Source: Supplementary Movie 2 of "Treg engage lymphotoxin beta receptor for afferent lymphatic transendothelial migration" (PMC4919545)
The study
The authors ask whether lymphotoxin (LT) carried by mouse Tregs, and its receptor LTβR on other cells, play a part in how Tregs move through tissue and into lymphatic vessels.

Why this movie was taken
It is the treated half of a pair; the other movie shows Tregs given the control antibody MOPC21. Wild-type C57BL/6 natural Tregs labelled with the dye eFluor 670 (apparently the cyan-white cells; the paper does not state the display colour) were incubated with LTβRIg, a fusion protein that blocks LT binding to LTβR, washed and injected into the ear pinna of a C57BL/6 mouse. Lymphatic vessels were marked by injected Alexa 488 anti-LYVE-1 (green). Four hours after cell injection the ear was removed and imaged in 37 °C saline by confocal microscopy, ×20. Single panel; z-stacks 18–24 µm deep, one per minute for 30 min (31 frames). How the stacks are displayed is not stated. Scale bar 80 µm.

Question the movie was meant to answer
How do LTβRIg-treated Tregs move in ear tissue near lymphatic vessels, in distance and speed?

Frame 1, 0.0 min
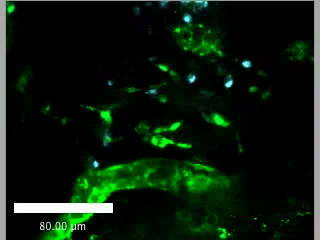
Tregs that enter skin normally crawl through the dermal matrix, reach a lymphatic vessel and squeeze between its endothelial cells into the lumen, from where lymph carries them to the draining node. In other work, CCL21 and S1P help guide T cells along this route. Here the contact under test is lymphotoxin on the Treg surface engaging LTβR, probably on the lymphatic endothelium. LTβRIg acts as a decoy that occupies the Tregs' ligand (it can also bind LIGHT); because the cells were washed before injection, the block should travel mainly with them and leave the host tissue's receptors free.

LYVE-1 outlines a curved lymphatic about 25 µm wide, its patchy, ridged staining fitting an endothelial sheet seen through depth. The separate spindly or branched LYVE-1-positive cells in the interstitium are probably dermal macrophages, so LYVE-1 alone does not mean vessel.

Four hours after injection, most Tregs are still in the interstitium, many tens of micrometres from this vessel. Several are compact, about 7 µm across, while a few look elongated, as crawling cells can. One sits at the vessel's outer edge, and another overlaps a LYVE-1-positive interstitial cell, through contact, dye uptake or stacking in depth. None is clearly inside the lumen. Whether they are moving, one frame cannot say.

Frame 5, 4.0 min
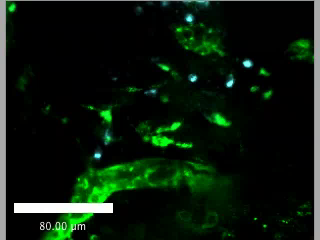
The Treg at the lymphatic's outer edge crawls away from the vessel instead of entering it. It barely moves for the first minute or so, then elongates obliquely and backs off, ending about 7 µm farther into the interstitium, with a faint extension toward the dye-overlapping LYVE-1-positive cell. This stop-and-go stretching fits actin-driven amoeboid crawling, and most of the travel falls after 2 min. Blocked lymphotoxin might leave the Treg without a signal that holds it at the endothelium or opens a way through, but ordinary random searching would look the same.

Most of the other bright Tregs only shift together with the tissue, by about 1 µm, so they are essentially stationary. Their compact shapes suggest that they are not polarised for migration, whether because of the block, poor health or the explant. One small, dim Treg moves about 4 µm, elongating midway and then fading, perhaps by leaving the imaged depth. The lymphatic and LYVE-1-positive interstitial cells hold their positions.

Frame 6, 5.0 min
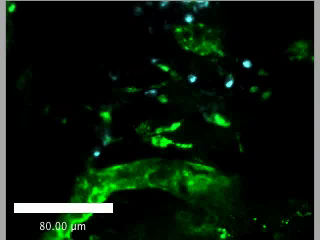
The Treg that backed off from the lymphatic keeps retreating, but at about half its earlier pace. It moves roughly 1.6 µm farther into the interstitium relative to the drifting tissue, against about 3 µm in each of the two minutes before, and its body is compact with only a faint extension on the leading side. This fits crawling with a weaker or shorter protrusion, not a full stop: the step is well above the half micrometre or so by which stationary cells appear to move. It does not turn back toward the endothelium, but one minute is too short to say that blocked lymphotoxin removed an attraction.

The other bright Tregs again shift only with the tissue, so they remain arrested even though a similarly treated cell shows that movement is possible here. Fainter dye-labelled cells become clearer beside LYVE-1-positive interstitial cells and elsewhere away from the vessel. Because some LYVE-1-positive cells dim and other parts of the lymphatic wall sharpen at the same time, the sampled depth has probably shifted slightly, so these Tregs need not have migrated in. No Treg is seen crossing the lymphatic wall.

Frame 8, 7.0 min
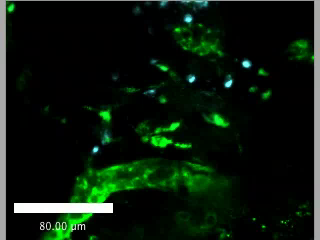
The Treg retreating from the lymphatic holds a slow, nearly steady crawl, still away from the vessel. Relative to the tissue it moves about 3.3 µm farther into the interstitium, roughly 1.5 µm in the first minute and 2 µm in the second, much like the minute before, and by 7 min it is slightly stretched along its path. This looks like one continuous run at reduced speed, with actin probably renewing the leading edge, so no stop has yet interrupted the retreat. The cell keeps its earlier heading and nears the dye-overlapping LYVE-1-positive cell, perhaps along a shared matrix track or toward a local cue. Persistent retreat fits a lost endothelial attraction, but a single cell cannot tie that to blocked lymphotoxin.

The other bright Tregs remain arrested, so motility differs among cells given the same treatment. One faint Treg rounds up and shifts about 2 µm, while dye beside another LYVE-1-positive cell fades. Because some LYVE-1-positive cells brighten meanwhile, a change in sampled depth could explain both. No Treg enters the lymphatic.

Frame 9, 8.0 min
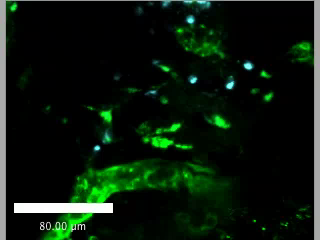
The Treg leaving the lymphatic continues into the interstitium but has drawn itself in. It gains about another 2 µm relative to the nearby tissue, close to its pace in the minute before, and goes from stretched along its path to compact. This fits the contraction half of an amoeboid crawling cycle, with myosin probably pulling the rear up after the front has advanced. It keeps its heading and edges closer to the dye-overlapping LYVE-1-positive cell, without visibly touching it. That cell could be a source of a local cue, or simply lie along the same matrix track.

The bright Tregs deeper in the interstitium move 1–2 µm, but the LYVE-1-positive cells beside them move as far in the same direction, so the tissue is carrying them. Their unchanged compact outlines support continued arrest. Including this drift would overstate their migration speed. The lymphatic itself hardly shifts, and no Treg approaches or enters it.

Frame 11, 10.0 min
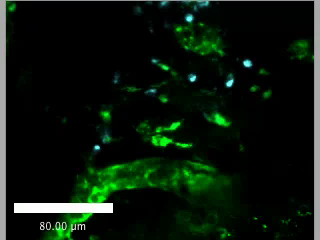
The Treg that had been crawling away from the lymphatic makes its first clear pause. It stays compact and shows no net advance relative to the nearby tissue over these two minutes, after about 2 µm in the minute before. The gap to the dye-overlapping LYVE-1-positive cell does not clearly close, which weakens the idea of a strong pull toward it. A faint extension behind the Treg, toward the vessel, could be a trailing uropod still attached to matrix or a tissue strand beneath it. A run followed by a stop is typical of T cell crawling, and the cell does not turn back toward the endothelium.

The bright Tregs deeper in the interstitium move only 1–2 µm along with their LYVE-1-positive neighbours, so they remain arrested. One faint Treg lengthens and ends about 3 µm from where tissue drift would have carried it, possibly the start of polarisation. Between 9 and 10 min, however, several LYVE-1-positive cells dim or lose their processes while another brightens; a change in sampled depth is likelier than cell retraction, and could alter this Treg's outline too. No Treg enters the lymphatic.

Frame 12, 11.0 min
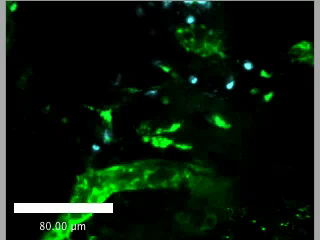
The Treg beside the lymphatic stays in its pause. It shifts sideways by only about 1–1.5 µm relative to its neighbours and looks slightly less round, which could be membrane probing or the start of repolarisation but is too small to count as a new run. It neither returns to the endothelium nor closes on the dye-overlapping cell. Faint LYVE-1 signal still lies between it and the vessel, so the extension noted at 10 min is more likely tissue beneath it than a uropod.

The bright Tregs deeper in the interstitium remain compact and move about 2 µm toward the vessel together with nearby LYVE-1-positive cells, so this is tissue drift and their arrest continues. Several LYVE-1-positive cells brighten, and one regains its processes, while others and part of the lymphatic wall dim. This mixed change fits another shift in sampled depth, which probably also explains two faint Tregs fading, including the one that seemed to be polarising. No Treg enters the lymphatic.

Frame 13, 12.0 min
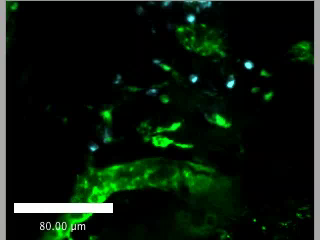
The Treg beside the lymphatic starts to move again, now sideways rather than farther from the vessel. Relative to the surrounding tissue it slides about 2 µm roughly parallel to the lymphatic wall, while its body goes from compact to broader and more angular, as if a new protrusion were forming. The small shift at 11 min may therefore have been the start of repolarisation. The Treg widens its gap from the dye-overlapping LYVE-1-positive cell, which further weakens the idea that this cell attracts it. A turn after a pause fits local searching, with or without blocked lymphotoxin.

The bright Tregs deeper in the interstitium keep their compact shapes and drift about 1 µm with their LYVE-1-positive neighbours, so they remain arrested. One faint Treg reappears almost where it faded, while one LYVE-1-positive cell loses a process and another brightens; this supports a shift in sampled depth over Treg arrival. No Treg enters the lymphatic.

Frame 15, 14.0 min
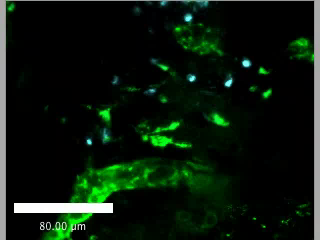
The Treg near the lymphatic turns its sideways start into a new run, heading obliquely away from the vessel. Relative to nearby tissue it moves about 5.5 µm, roughly 2 µm in the first minute and 3.5 µm in the second. At 13 min its bright body lies at an angle to the new path, with fainter dye spread on the leading side, and by 14 min it has drawn in to a small, compact body. This order fits actin pushing a front forward in the new direction, then myosin probably contracting the rest of the cell, and it supports repolarisation at 11–12 min. The Treg slides past the dye-overlapping LYVE-1-positive cell without approaching it, so that cell now looks unlikely to be its target. Turning but never returning to the endothelium could reflect blocked lymphotoxin, though the control cells are needed to tell.

The bright Tregs deeper in the interstitium travel about 2 µm in step with their LYVE-1-positive neighbours, while the lymphatic barely shifts. They remain compact and arrested, so their apparent speed is tissue drift. No Treg enters the lymphatic.

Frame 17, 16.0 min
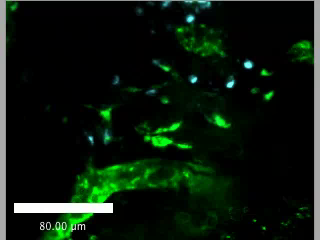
The Treg near the lymphatic first edges on into the interstitium, then halts and stretches out at both ends. Relative to nearby tissue its body advances a little over 2 µm, nearly all in the first minute. In the second the body almost stops while the cell lengthens from a compact spot into a narrow spindle. Its stronger extension is a taper on the vessel side, pointing obliquely toward the wall; a fainter, thinner wisp lies on the far side, away from the vessel and from the dye-overlapping LYVE-1-positive cell. The compact body a minute earlier showed no such taper, so this is probably a newly forming protrusion and not an old trailing tail, but one frame cannot say which end is actin-driven and will lead. The Treg has thus stopped advancing without yet choosing a direction.

The bright Tregs deeper in the interstitium, including one with a dim extension that does not change, shift about 2 µm, mostly in the second minute. Their LYVE-1-positive neighbours move equally while the lymphatic hardly does, so the interstitium is deforming around arrested cells. No Treg enters the lymphatic.

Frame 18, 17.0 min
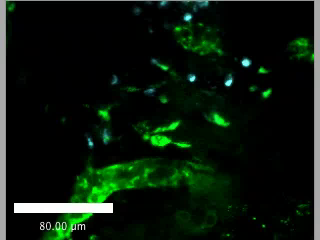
The Treg near the lymphatic reverses and makes its first clear shift back toward the vessel. Its brightest part moves about 3 µm toward the endothelium relative to nearby tissue, into the side where the stronger taper had formed a minute earlier, while the cell stays a narrow spindle and its dimmer end still points into the interstitium. The vessel-side taper therefore looks like the new front, and the dimmer end like a rear or an abandoned protrusion; cytoplasm shifting within the elongated cell could also account for part of this. Switching ends fits a Treg whose actin front is not held by a stable cue, and it weakens the idea of steady retreat caused by a lost endothelial attraction. The cell is still more than 10 µm from the wall, so this is not yet an approach to enter.

The bright Tregs deeper in the interstitium move about 2 µm with their LYVE-1-positive neighbours, away from a nearly still lymphatic, so they remain arrested. No Treg enters the vessel.

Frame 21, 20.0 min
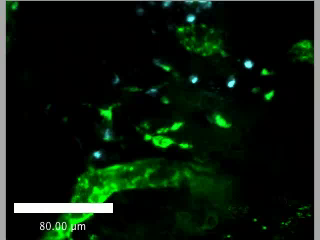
The Treg near the lymphatic commits to its reversal and crawls back toward the endothelium. Relative to nearby tissue it covers about 10 µm net, with nearly 3 µm in the first minute, a burst of 8–9 µm in the second and about 2.5 µm, now mostly along the vessel, in the third. Before the burst it broadens, with a dimmer lobe on the vessel side that fits a new actin-driven front; at 19 min it is still long and two-lobed, and by 20 min it has drawn into a rounder body, probably as myosin retracts the rear. Whole-cell travel confirms that the 17 min shift was not just cytoplasm moving within a stretched cell.

The Treg's edge now lies about 6–7 µm from the main wall, beside a faint LYVE-1-positive projection that might guide it. Its return argues against my suggestion that blocked lymphotoxin had removed attraction to the vessel, although chance wandering would look similar.

The bright Tregs deeper in the interstitium drift about 2 µm with their LYVE-1-positive neighbours, so they remain arrested. No Treg enters the lymphatic.

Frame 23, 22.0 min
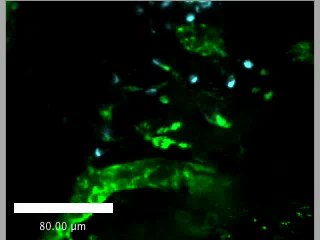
The Treg that returned toward the lymphatic stalls short of the wall and does not carry its burst through to contact. In the first minute it slides a little over 1 µm along the vessel. In the second it edges about 1 µm back into the interstitium, changing from a round spot to a taller, angular body with a dim lobe on the side away from its brightest part. Such small, turning steps fit a crawling cell probing for a new front between runs. An attractive cue strong enough to hold its heading should probably have brought it to the endothelium, so the return looks more like wandering, though two minutes of pause is weak evidence. Whether blocked lymphotoxin contributes cannot be judged from this cell.

The bright Tregs deeper in the interstitium remain compact and arrested, moving under 1 µm with the tissue. The dye-overlapping cell and a branched LYVE-1-positive neighbour dim while another LYVE-1-positive cell brightens, again suggesting a shift in sampled depth. No Treg enters the lymphatic.

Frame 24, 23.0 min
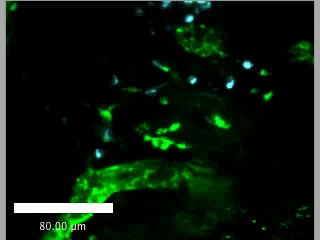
The Treg near the lymphatic remains paused, its edge about 8–9 µm from the main wall. It shifts less than 1 µm toward the vessel, about as far as the neighbouring dye-overlapping cell moves, so this is mostly tissue drift and not a renewed approach. Its body becomes slightly fuller and rounder, while the dimmer lobe away from its brightest part persists without lengthening. The lobe has therefore not yet become a leading front that pulls the cell along. Three minutes with under 2 µm of net travel after the burst fit a Treg waiting to repolarise. Being this close to the endothelium has not been enough to trigger contact, but a pause this short cannot show that blocked lymphotoxin is the reason.

The bright Tregs deeper in the interstitium drift about 1 µm with their LYVE-1-positive neighbours and stay arrested. One LYVE-1-positive cell regains a process while faint dye-labelled wisps appear and others fade, which fits another shift in sampled depth. No Treg enters the lymphatic.

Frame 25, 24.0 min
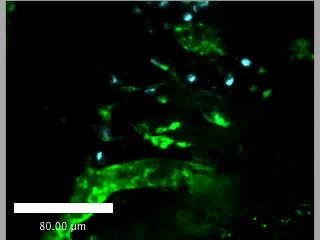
The Treg near the lymphatic ends its pause and takes a short step toward the endothelium. Its brightest part advances about 2 µm relative to the almost still vessel, or about 3 µm relative to the dye-overlapping cell, which drifts slightly the other way. The body narrows from a full, angular shape into a spindle pointing roughly at the wall, with faint dye on the vessel side. This fits repolarisation, with actin probably building a front there, though dye shifting within the cell could explain part of the movement. A second step toward the vessel further weakens the idea that blocked lymphotoxin abolishes approach, but it still allows a defect in contact or crossing. A dark gap to the main wall remains.

The bright Tregs deeper in the interstitium stay compact and are carried about 2 µm away from the lymphatic with their LYVE-1-positive neighbours, so they remain arrested. A faint dye-labelled strand beside one LYVE-1-positive cell sharpens while LYVE-1 signal elsewhere dims, which fits a shift in sampled depth better than Treg arrival. No Treg enters the lymphatic.

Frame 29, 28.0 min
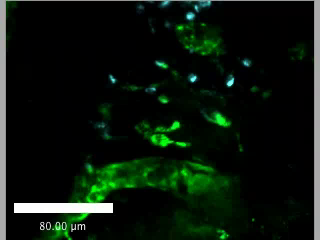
The Treg near the lymphatic follows through on its approach and reaches the vessel's outer edge. It travels 12–13 µm net in four minutes at 3–5 µm per minute, first toward the wall, then increasingly along it. Its body shortens from a spindle to an angular and then compact form, touches the wall in projection at 27 min, and by 28 min is dim and elongated, overlapping a LYVE-1-positive patch. This fits repeated actin-driven advance and rear contraction, perhaps with crawling along the endothelium. Approach is therefore possible after LTβRIg treatment, but overlap in depth could mimic contact. The fading is not evidence of entry: another Treg and several LYVE-1-positive cells dim too, so sampled depth probably changed.

Most bright Tregs deeper in the interstitium stay arrested, drifting 1–2 µm. Two fainter ones do not: one elongated Treg slides roughly 3 µm beyond drift onto a LYVE-1-positive cell, possibly using its surface or adjacent matrix as a track, and another narrows to a rod and shifts 2–3 µm. Beside the dye-overlapping cell, a second patch of dye separates; it may be a Treg moving off that cell or one brought into the imaged depth. No Treg is clearly inside the lumen.

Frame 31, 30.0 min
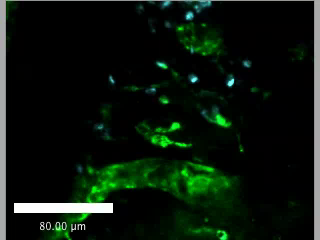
The Treg that reached the lymphatic slides off its LYVE-1-positive patch and continues along the vessel's outer side. It covers about 6 µm in the first minute and only 1-2 µm in the second, ending dim and compact beside the outer wall. The patch stays in place without the dye, so the Treg had neither anchored there nor visibly begun crossing; the overlap at 28 min was brief contact or stacking in depth. Surface crawling could explain the path, but so could movement through adjacent matrix.

The bright Tregs deeper in the interstitium shift only about 1 µm with their LYVE-1-positive neighbours and stay arrested. Dye becomes clearer beside two LYVE-1-positive cells, probably through changed depth.

Over 30 min, this Treg wandered, returned and passed along the wall, so LTβRIg treatment did not abolish motility or approach. No Treg clearly entered the lumen, which would fit impaired crossing, but only the MOPC21 control can show whether blocked lymphotoxin caused that or the widespread arrest.

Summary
Tregs leave skin by crawling through dermal matrix to a lymphatic and squeezing between its endothelial cells. LTβRIg occupies lymphotoxin on the Tregs, so their signal to LTβR, which lymphatic endothelium expresses strongly (PMC8065509), should be weakened.

One Treg began at the outer edge of the LYVE-1-positive vessel and crawled into the interstitium without a full stop, at 3 µm per minute and then about 2 (2–8 min). It paused at 8–10 min, turned, and reached its farthest point, about 20 µm from its start, by 15–16 min. It reversed at 17 min, crawled back with a burst between 18 and 19 min, then stalled with its edge 6–9 µm from the wall until 23 min. It reached the wall in projection at 27–28 min and slid along its outer side by 30 min, though its dimming makes these last positions less certain. Alternating stretched and compact shapes fit actin-driven protrusion followed by probable myosin contraction.

The bright, compact Tregs deeper in the tissue only drifted with LYVE-1-positive neighbours; two fainter ones shifted a few micrometres and changed shape. No Treg clearly entered the lumen.

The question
Partly answered. The one far-travelling Treg covered roughly 75 µm in 30 min, about 2.5 µm per minute on average and 8–9 µm in its fastest minute (between 18 and 19 min). Its wandering left a net displacement of only about 13 µm (compare 0, 16, 22 and 30 min). Four bright Tregs deeper in the interstitium ended within about 3 µm of their starts, partly through tissue drift (0 against 30 min). LTβRIg-treated Tregs therefore mostly stay put here, but can still crawl and approach a lymphatic. Flat images miss movement in depth. In the paired MOPC21 movie most trackable Tregs also ended only about 2 µm from their starts after tissue drift is removed, while a few moved 6–17 µm and one went from the vessel's edge to over its interior. So arrest by itself is not a sign of the block, and with one field each, in which cells sit at different distances from a vessel, the pair cannot show that the block reduced distance or speed.

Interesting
First, motility is split: one Treg wanders, two shift a little, and similarly treated neighbours stay arrested. Confidence in the split is high, in its cause low. Since arrested Tregs are also common after MOPC21, poor viability, dense matrix or adhesion are at least as likely as uneven blockade. A viability dye, anti-Ig staining for bound LTβRIg and collagen imaging in both groups would separate these.

Second, the motile Treg reaches the wall at 27–28 min and slides past by 30 min, whereas one MOPC21-treated Treg ended over the vessel's interior. Approach and crossing may be separate steps, with lymphotoxin needed more for the second. Confidence is low: this is one cell on each side, and contact or entry could be overlap in depth. Three-dimensional tracking of many contacts, measuring dwell and entry with LTβR deleted in lymphatic endothelium, would test it.

Third, dye lies on or beside LYVE-1-positive interstitial cells: one elongated Treg slides onto one by 27 min, and a dye patch separates beside another at 26–28 min. They could be tracks, partners or phagocytes taking up dye. Confidence is moderate for proximity, low for function. Macrophage markers, higher-resolution z-stacks and macrophage depletion would help.

